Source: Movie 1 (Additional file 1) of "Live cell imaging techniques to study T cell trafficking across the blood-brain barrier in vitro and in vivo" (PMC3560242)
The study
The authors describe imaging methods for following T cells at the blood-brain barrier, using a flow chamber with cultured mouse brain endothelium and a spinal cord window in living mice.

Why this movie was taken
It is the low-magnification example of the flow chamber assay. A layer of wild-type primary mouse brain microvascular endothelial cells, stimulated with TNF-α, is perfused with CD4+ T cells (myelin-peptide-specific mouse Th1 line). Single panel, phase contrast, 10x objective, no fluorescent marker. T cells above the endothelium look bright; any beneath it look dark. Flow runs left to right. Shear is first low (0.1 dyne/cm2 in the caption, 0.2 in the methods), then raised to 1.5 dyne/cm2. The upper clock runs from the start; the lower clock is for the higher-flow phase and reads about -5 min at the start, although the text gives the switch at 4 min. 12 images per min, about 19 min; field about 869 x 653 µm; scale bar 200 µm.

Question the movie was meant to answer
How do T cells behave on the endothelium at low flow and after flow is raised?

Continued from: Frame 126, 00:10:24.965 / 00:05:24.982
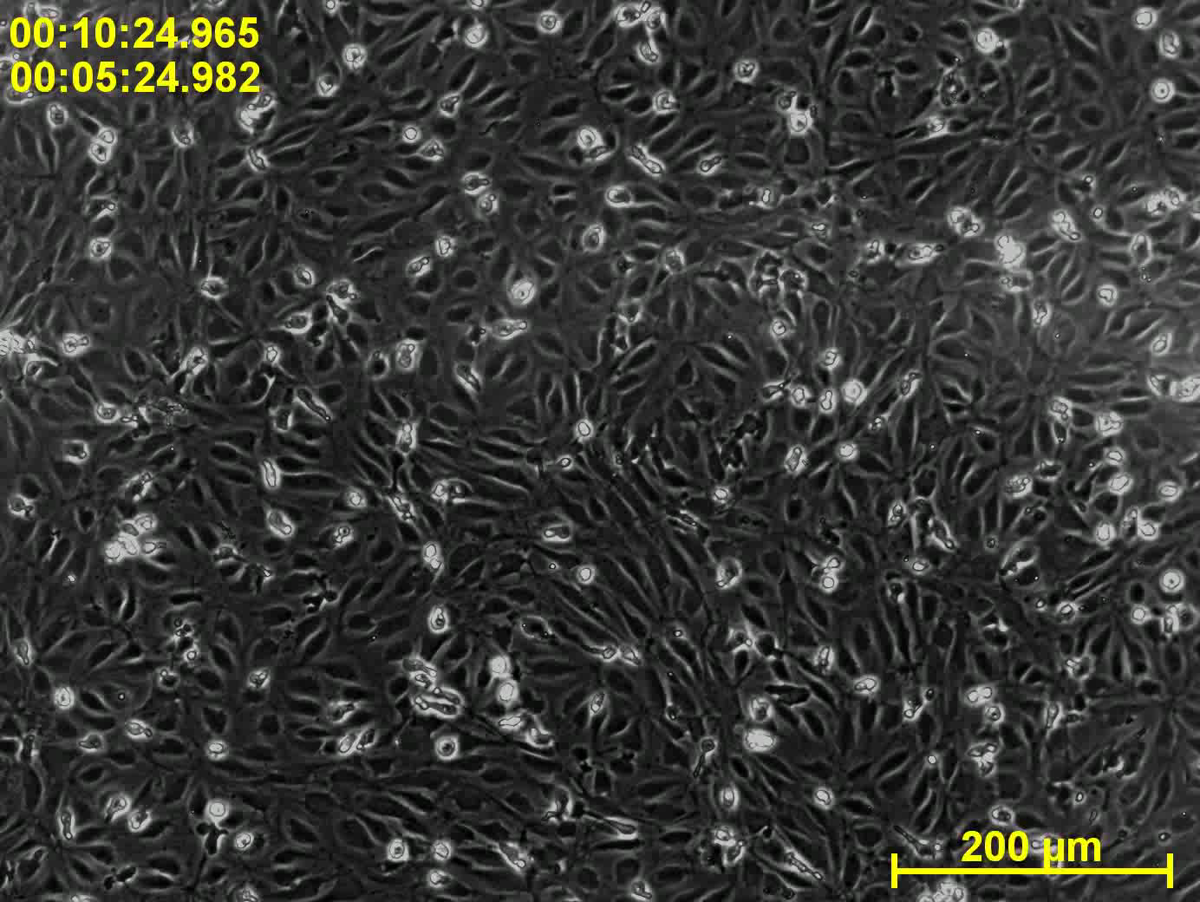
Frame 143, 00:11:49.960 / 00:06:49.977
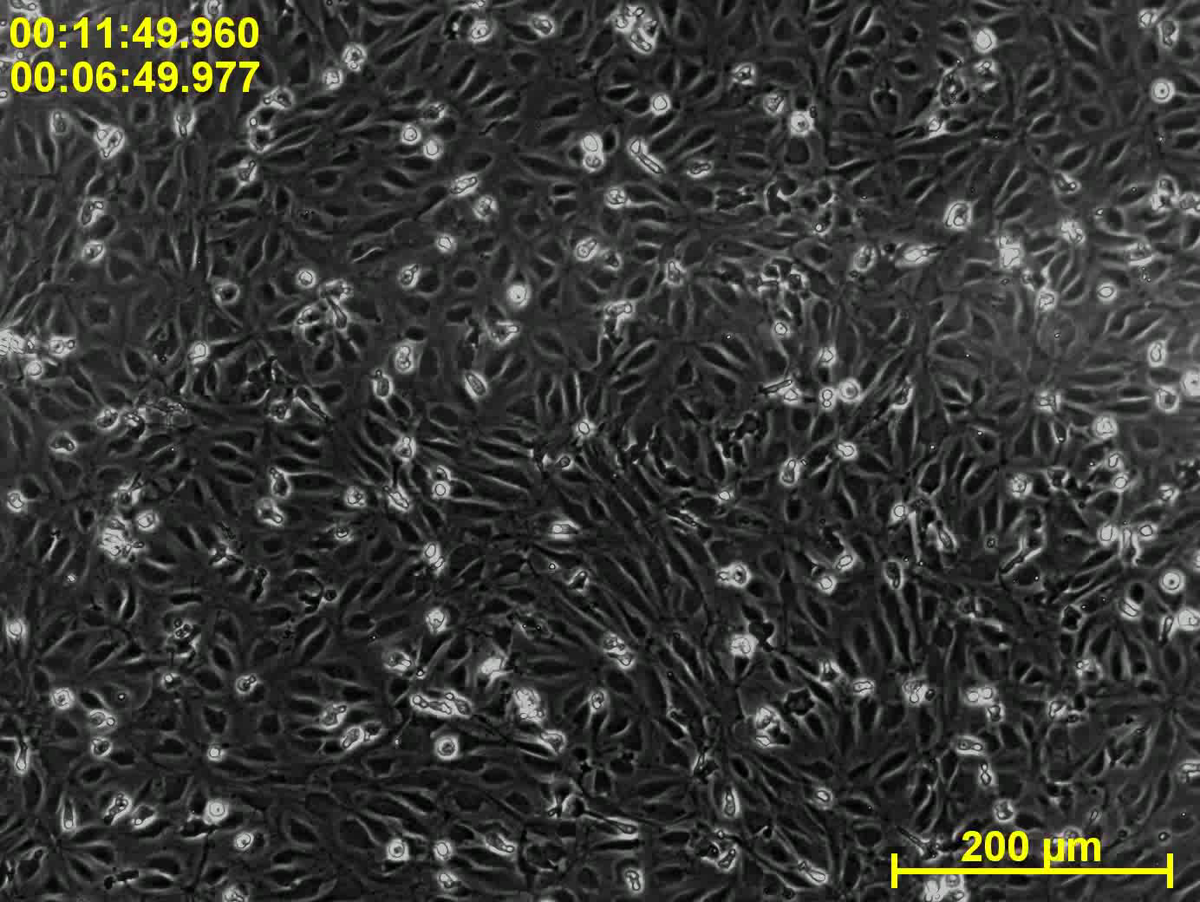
The T cells continue to crawl and probably to cross one by one, and two sequences now show the exchange clearly. In the downstream half, below mid-field, a compact bright T cell loses its bright body between about 5 min 15 s and 6 min 20 s on the lower clock, while a dark, rounded body grows at the same spot and remains. Upstream of mid-field, another loses its bright body mostly between 5 min 35 s and 6 min, leaving a small remnant that vanishes by about 6 min 35 s above dark, irregular lobes. In both the bright part shrinks as the dark part grows, as expected when a cell draws its body beneath the endothelium and its rear follows last.

Nearby, the T cell with a dark middle behaves differently. It keeps a complete bright rim throughout, slides farther across the flow, and from about 6 min 30 s narrows into a brighter oval. It was therefore probably spread on the surface and is now contracting, not returning from below. An unbroken rim thus seems a better sign of position than a dark centre.

A dark body below mid-field in the upstream half shifts into a lobe beside its former place, still without a halo. Several clustered cells dim and spread, while certain round neighbours stay fixed. No wave of detachment occurs.

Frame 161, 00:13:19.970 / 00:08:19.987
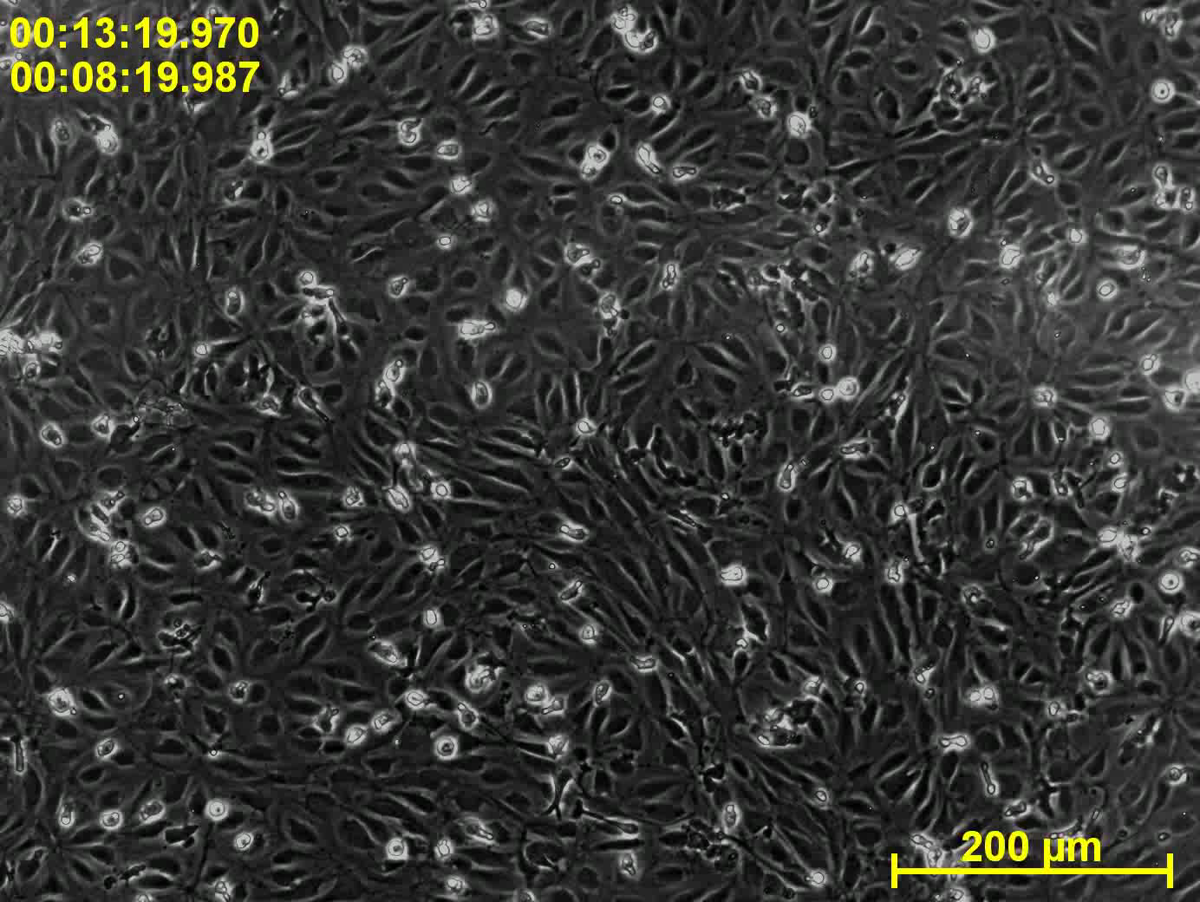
The T cells are crawling farther, and more of them give part-by-part sequences that fit crossing. In the downstream half of the field, below mid-field, a bright T cell lies between dark lobes by about 7 min 5 s on the lower clock, keeps its bright body until about 7 min 50 s, then loses roughly half of it over the next 30 s. A cell squeezing beneath the endothelium would fade like this; strong flattening is less likely because no bright rim spreads outward. The T cell beside the bright round pair also dwindles, to a point by about 8 min 10 s, while the pair itself stays fixed.

Two touching T cells nearer mid-field separate. One travels about 19 µm mainly upstream and the other about 15 µm downstream with a thin tail behind it, at roughly 10-13 µm/min. Opposite paths under one flow point to active, integrin-dependent crawling, although drag may help the downstream cell.

The dark body left at the old clump's remains keeps changing its outline without regaining a halo. Fresh supply is nearly absent, there is no mass detachment, and the endothelial sheet looks continuous.

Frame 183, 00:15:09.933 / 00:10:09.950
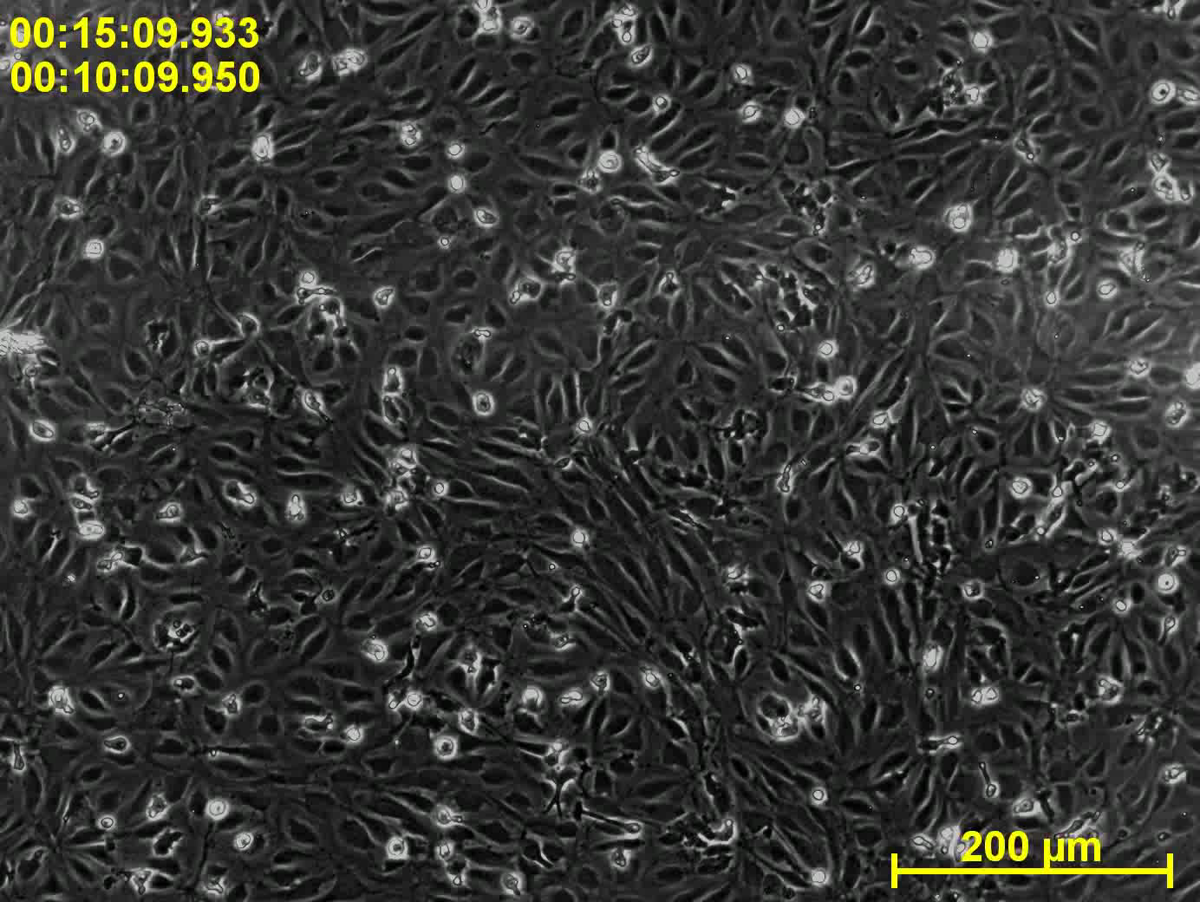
The T cells are increasingly moving from crawling to what is probably diapedesis, since several lose their bright halos and stay dark at different spots. In the upstream half of the field, one round T cell dwindles between about 8 min 50 s and 9 min 30 s on the lower clock to a tiny bright dot beside dark, irregular strands, and remains so for the rest of the interval. Two others darken part by part: one in a bright group breaks up into dark lobes with bright scraps between them, while another gains a dark lobe by about 9 min 15 s and keeps only a bright remnant at the end.

Nearby, below mid-field, a dark streak without a halo lengthens to about 45 µm beside a T cell that stays bright. It is probably a T cell already beneath the layer and drawn out along a narrow path, since from other work T cells there are flattened and steered by endothelial adhesions (PMC5810271).

Other T cells still crawl; a few shift roughly 15-19 µm upstream. Some round cells remain bright and fixed, so progress is uneven. With no mass detachment and no broad gap in the sheet, darkening rather than wash-off probably explains much of the loss of bright cells.

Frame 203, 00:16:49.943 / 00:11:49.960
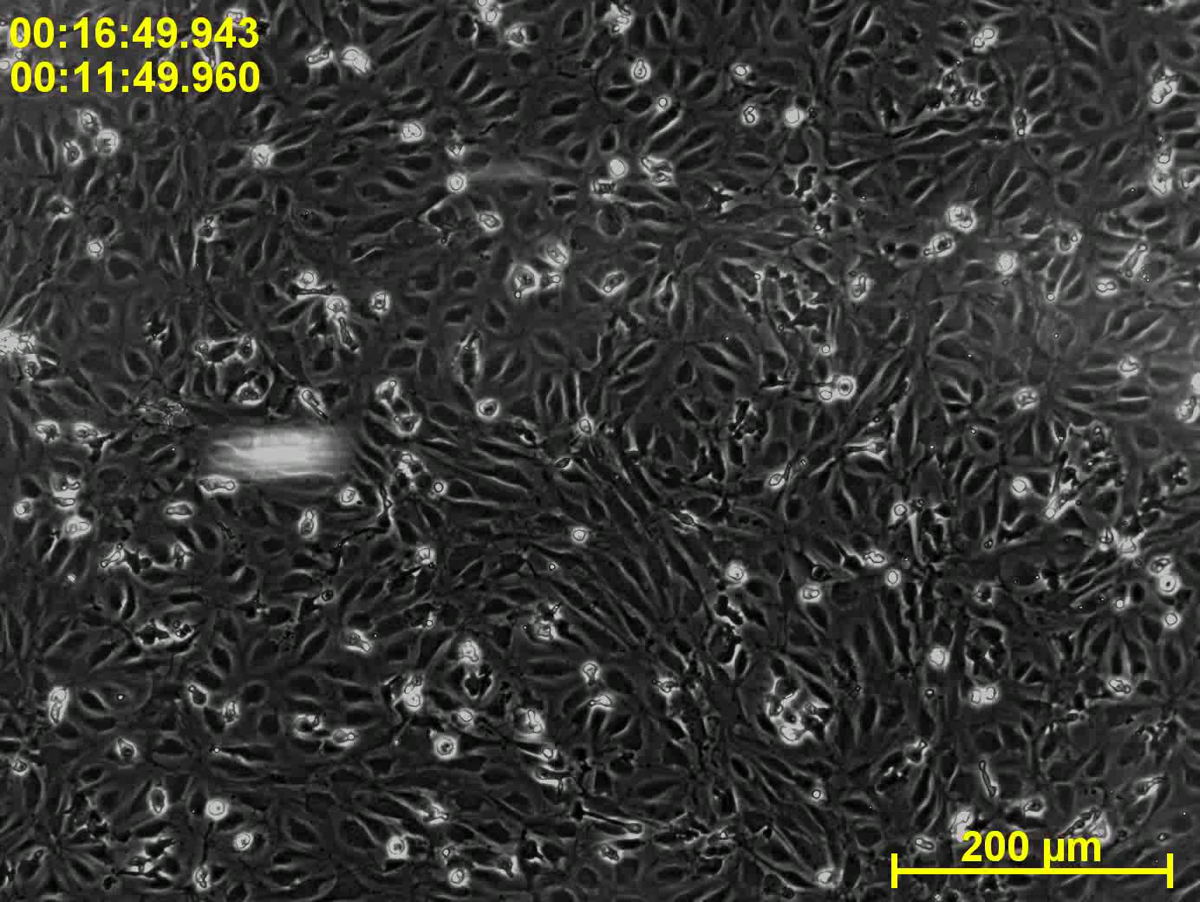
The T cells continue to crawl and are probably still passing beneath the endothelium a few at a time. In the upstream half of the field, below mid-field, one bright T cell shrinks from about 10 min 25 s on the lower clock to a small bright dot by the end, while a thin, dark, widely spread body grows beside it. The growth beside the shrinking cell fits diapedesis better than rounding or detachment. Close by, the long dark streak pulls in one end by about 20 µm over a minute and shortens, as a T cell crawling under the layer would do by releasing its rear.

Another compact T cell in the same region becomes longer and paler after about 10 min 40 s, but it keeps a bright rim and shifts upstream, so it is probably flattening and crawling on top.

Two other T cells in the upstream half each shift roughly 18 µm, one upstream and lengthening, the other obliquely downstream. With round neighbours fixed, this again favours individually steered crawling over drag.

At the end, a large out-of-focus body streaks along the flow, probably a late clump of T cells passing well above the layer. Its elongation shows that flow continues, and the bound T cells beside it remain attached.

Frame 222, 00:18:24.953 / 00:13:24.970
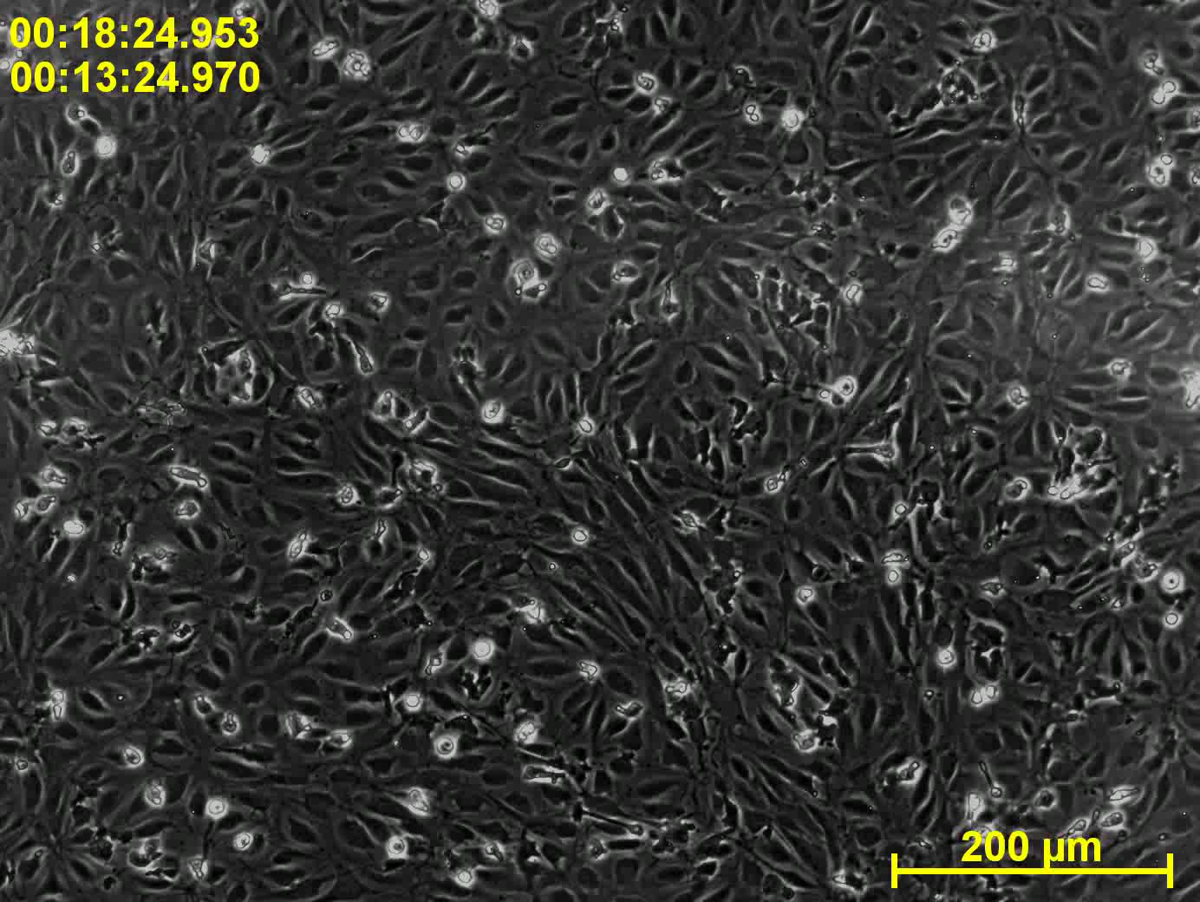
The T cells are still crawling and probably crossing one by one, without settling into a single final state. In the upstream half of the field, above mid-field, a round, bright T cell that had stayed fixed shrinks steadily from about 12 min 40 s on the lower clock to a small bright remnant, while dark patches appear beside it. Long-lasting arrest therefore does not rule out later crossing. Upstream of mid-field, an already dark body with bright edges breaks into separate dark lobes without brightening, probably a T cell reshaping beneath the layer. Several T cells in the group at the old clump's remains also dim.

Another T cell separates from a nearly fixed neighbour and extends roughly 15-20 µm obliquely downstream, while one nearby moves about as far, mainly across the flow, so both probably steer themselves. Beside the dark bodies at the clump's remains, a T cell instead becomes rounder and brighter late on, perhaps by actomyosin contraction, so it remains above the layer.

Further blurred bodies pass at different positions, so the late clump I noted was not an isolated straggler. Bound T cells largely hold, and the endothelium shows no broad gap.

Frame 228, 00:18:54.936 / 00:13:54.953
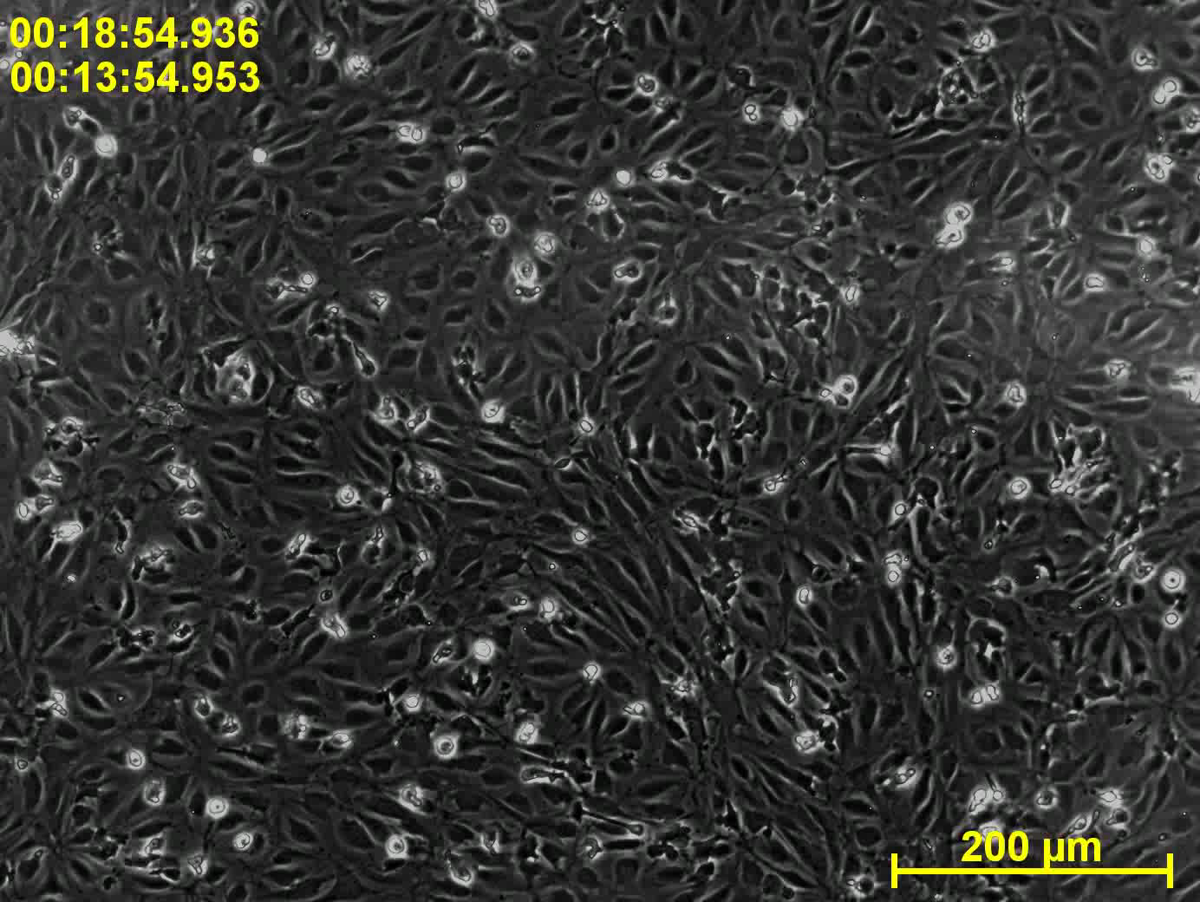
The T cells are still reshaping, crawling and probably crossing singly as the recording nears its end. Upstream of mid-field, one bright T cell beside an elongated neighbour loses more than half of its bright area over these 30 s, while the dark lobes next to it enlarge. The reciprocal change fits a body slipping beneath the endothelium, although the sequence is not finished when the recording stops.

The T cell that was extending obliquely downstream keeps its long shape, and its front advances only about 4 µm. Its bright outline stays complete, so it is still crawling on top, slowly and with its rear attached. Near the downstream edge, some elongated T cells become rounder and brighter, and a thin process is shortened, so contraction still reverses spreading there.

Blurred bodies keep streaking past, confirming flow, yet bound T cells hold without mass loss. At nearly 14 min of raised shear, arrest is therefore durable and crawling well supported, while crossing is probable for a good number of cells but is not proven by phase contrast alone.

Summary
Inflamed brain endothelium recruits T cells in steps: capture, arrest, crawling and, for some, probable crossing. TNF-α probably enables this through VCAM-1 and ICAM-1, which bind T cell α4β1 and LFA-1. The layer began almost bare. T cells appeared from about 25 s and settled once their streaks gave way to compact bodies at 40 s; dozens had arrested by 2 min 25 s.

Streaks mark the flow increase near 5 min (upper clock). Nearly all bound T cells held while a dense wave of unbound cells passed, with an apparent brief dip in flow at 20 s on the lower clock. At 55 s about three in ten settled cells sat where none had been before the wave. From about 2 min of the higher-flow phase, T cells crawled in many directions. Also from just after 2 min, single bright cells shrank to a point over roughly 30-60 s while dark bodies grew beside them. Such dark bodies then accumulated steadily, while bright bodies fell by about 30% between 1 min and the end, without mass wash-off or a broad gap in the sheet.

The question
At low flow, T cells accumulate on the endothelium, and many arrest within minutes. After flow rises, most early arrivals hold, then a fifth to a third shift more than 6 µm in each minute or two, somewhat more often upstream in the first minutes; some probably cross.

The movie answers this well for the first steps. Low-shear capture (upper clock 2 min 25 s to 4 min 5 s) and resistance to raised flow (lower clock 5 s to 55 s) are clear, although the wave means later cell number does not measure resistance of the low-shear arrivals alone. Crawling is well supported, best by cells moving 20-30 µm upstream between 4 min 5 s and 5 min 25 s and by the pair separating between 6 min 50 s and 8 min 20 s. Crossing is strongly suggested by reciprocal loss of bright cells and growth of lasting dark bodies, clearest at 2 min 5 s to 2 min 45 s, 4 min to 4 min 45 s and 5 min 15 s to 6 min 20 s, but the lack of a marker for depth leaves it unproven.

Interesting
1. Dark centres do not all mean the same thing. A T cell upstream of mid-field stayed dark inside for over 2 min yet kept a complete bright rim, slid across the flow and rounded up by 6 min 50 s, whereas cells that shrank to a point left bodies without a bright rim that stayed dark. Perhaps the first is spreading on top and the second is crossing. I am fairly sure of the two patterns, less of the depth. Confocal imaging of labelled T cells and endothelial junctions would separate them.

2. Dark bodies bend, turn and retract without regaining a halo, as the long streak does after 10 min 10 s. T cells may crawl beneath the endothelium; in other work they do so flattened and slowly, steered by endothelial focal adhesions (PMC5810271). By the end the bodies are spread unevenly over distances of 60-100 µm, but close groups are no more frequent than chance, so crossing hot spots are only a guess. Tracking with labelled T cells, ICAM-1, junctions and focal adhesions would test both.

3. T cells from the wave, including clumps, stayed despite the raised-flow setting. The apparent dip in flow or T cell-T cell adhesion may have helped. Their persistence is fairly certain, the mechanism speculative. Tracer beads with a flow sensor, and single-cell versus clumped inputs, would test this.

